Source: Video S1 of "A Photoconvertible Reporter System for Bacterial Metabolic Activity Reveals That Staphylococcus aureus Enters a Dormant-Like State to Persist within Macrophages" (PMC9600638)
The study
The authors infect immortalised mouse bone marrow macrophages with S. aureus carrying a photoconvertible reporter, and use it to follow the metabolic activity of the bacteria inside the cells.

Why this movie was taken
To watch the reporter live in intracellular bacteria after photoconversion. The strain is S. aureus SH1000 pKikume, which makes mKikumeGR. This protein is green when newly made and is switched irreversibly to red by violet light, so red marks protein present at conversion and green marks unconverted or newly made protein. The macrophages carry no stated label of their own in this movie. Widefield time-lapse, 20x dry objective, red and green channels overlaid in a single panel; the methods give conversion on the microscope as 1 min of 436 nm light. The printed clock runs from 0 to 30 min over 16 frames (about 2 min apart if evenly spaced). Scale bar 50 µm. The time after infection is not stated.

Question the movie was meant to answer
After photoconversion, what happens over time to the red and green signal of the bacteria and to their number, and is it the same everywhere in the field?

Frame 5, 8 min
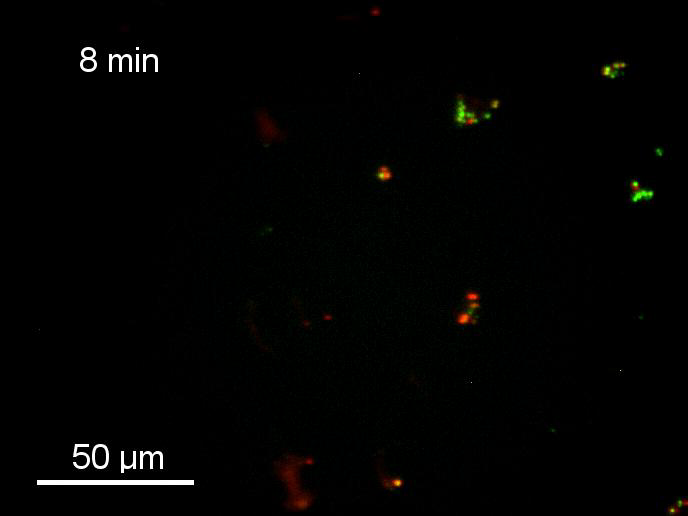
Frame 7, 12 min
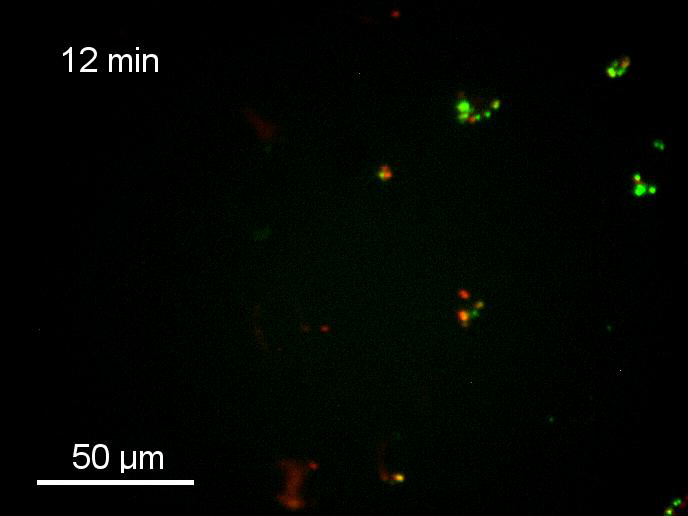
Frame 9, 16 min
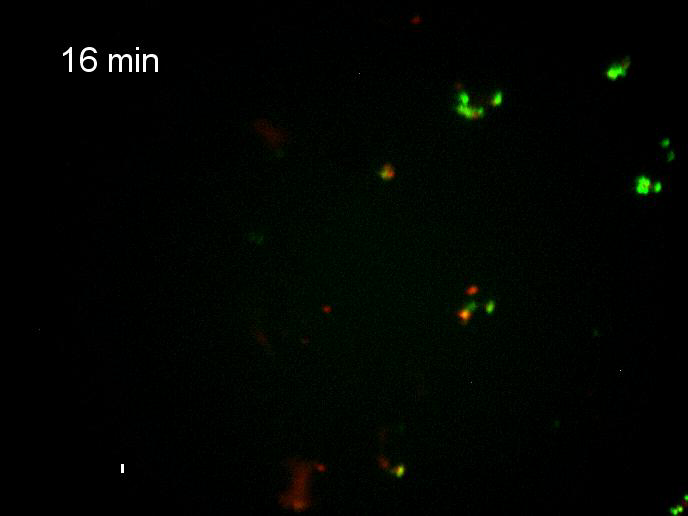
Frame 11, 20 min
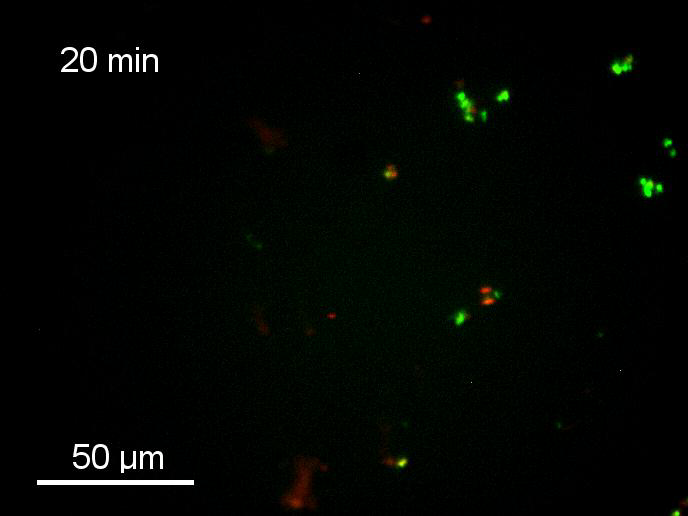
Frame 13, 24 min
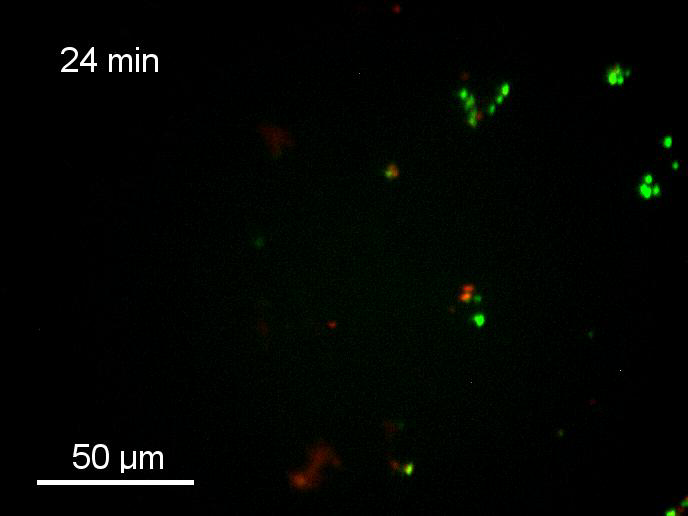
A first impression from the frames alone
One focus switches late while its close neighbours stay converted. Frames: beside a pair that stays mostly converted to 30 min, one focus goes from mixed at 10 to 12 min to strongly unconverted by about 22 min, some 10 min behind the peripheral groups. Inference: this may be a real reactivation after a lag, a phagosome changing state, or escape from a hostile compartment. Neighbours got nearly the same light, so dose cannot easily explain the difference. Foci cross between 16 and 18 min, so identity there depends on linking.

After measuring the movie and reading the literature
One bacterial focus greens beside red neighbours
In one cluster of bacteria, one focus replaced most of its old red reporter with green protein while two neighbours a few micrometres away stayed mostly red; it greened slowly from the start and faster from about the middle of the movie, so it sped up and did not wake from complete silence.

Missing tests first: there is no second movie, z-stack, host outline or compartment label, so neither the cause nor a shared macrophage can be tested. Everything below concerns 1 focus in 1 cluster.

The cluster lies right of centre and begins all red. By the last frame focus B is 90% green, while its red neighbours D and A are 32% and 24%. They start about 5-6 µm apart, so light dose is a poor explanation. The divergence is real.

Identity is the first worry, because foci cross at frames 8-10. Distance alone would favour a swap at frames 9-10. Red argues against it: converted protein is not remade, and a swap would need C's red to rise about fourfold in one frame. I keep the links, with some residual doubt.

The second question is whether B waits and then switches. The foci overlap early, so I separated them by spot fitting. B's green was never silent: it rises slowly from frames 2-3, much like its neighbours, and a flat-then-rise model is worse in 3 of 3 fits. But B then accelerates. Green goes from 85 to 163 at frames 7-8, with B's red steady and A and D flat, and a broken line fits as well as or better than a smooth curve. This went against my first reading of a simply gradual rise. A cautious note is that the green background rises one frame earlier and an upper-cluster focus also jumps at frame 8. A green bacterium joining from another plane is also possible.

B is not exceptional in timing. Of six other groups or foci, four become half green earlier and two later.

The simplest reading is uneven synthesis, probably with growth, among neighbouring bacteria. Growth is inferred, as cocci are unresolved. A change of state in B remains possible. Escape has no support here.

The source paper reports recovery in dividing and non-dividing bacteria and points to bacterial variability, but shows other cells of this movie. Its figures also expose a clock problem. In Fig. S1A the right-hand cell at 0, 15 and 30 min matches movie frames 1, 2 and 3 by eye, 3 of 3 panels, whereas Fig. 2B follows the printed clock. Full recovery within 90 min in fast-growing culture makes the slower clock plausible, not proven. The delay relative to other cells, four or five frames, could be about ten minutes or more than an hour.

Nearest known work is the single-cell use of this reporter in PMC6450975 and independent fates of Listeria in one macrophage. What is left is a single example of mid-course acceleration in S. aureus.

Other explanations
1. True change of state in B (reactivation, phagosome change or escape): about 15%. For: slope rises 3- to 4-fold near frame 7 with red steady and A and D flat. Against: B was not silent before; no compartment or host marker, so the cause is untestable here. S. aureus also grows in acidified phagolysosomes (PMC6050959 abstract), so greening does not imply escape.
2. A green bacterium joins B from another plane or from behind it: about 12%. For: green jumps while red does not. Against: B's position moves only 0.9 µm at that step; without z it cannot be excluded.
3. B and C exchange places at frames 8-10: about 7%. For: shorter paths at frames 9-10. Against: needs red to rise fourfold.
4. Display or exposure change: about 6%. For: central green background rises 3 to 9 between frames 6 and 7, and an upper-cluster focus goes 120 to 185 at frames 7-8. Against: A and D do not step then.
5. Unequal light dose or phototoxicity: about 5%. Against: foci start about 5-6 µm apart.

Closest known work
Nearest: PMC6450975 (opened in passages). Same pKikume reporter; dividing S. aureus turn green, non-dividing ones stay red in single-cell time lapse; full recovery within 90 min in exponential culture. Differs: not neighbours inside a macrophage.
PMC10478088 (opened in passages): Listeria in the same macrophage have independent fates, and onset of replication varies from 0 to 90 min. Differs: another species and lifestyle.
PMC6299164 (opened in passages): macrophages with replicated and non-replicated S. aureus by dye dilution. Differs: no time course of neighbours.
PMC8865412 (opened in passages): intracellular S. aureus persisters with heterogeneous lags. Differs: lag measured after transfer to liquid medium.
PMC12333996 (opened in passages): a subset of S. aureus in phagolysosomes eventually proliferates. Differs: long-term human macrophage model.
PMC6050959 (abstract; passage opened in a check was only Methods): growth in acidified phagolysosomes.
Left as new: one S. aureus focus that accelerates mid-movie beside two that plateau.

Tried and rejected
Silent lag (flat-then-rise): worse in 3 of 3 spot widths. My first view, that a smooth rise fits at least as well as a break, came from overlapping apertures; separating the foci weakened it, and I have narrowed the claim. Swapped links: rejected on red, although shorter at frames 9-10. Saturation: frames from 12 on were not used for timing; hollow red rims on saturated green look like compression. Repeated frames: none, differences 0.59-2.67. Boxes for lone and bottom foci in checks missed their targets and were replaced by tracking. Bleaching explains some red loss, since A and D fade too, but not B's larger loss.

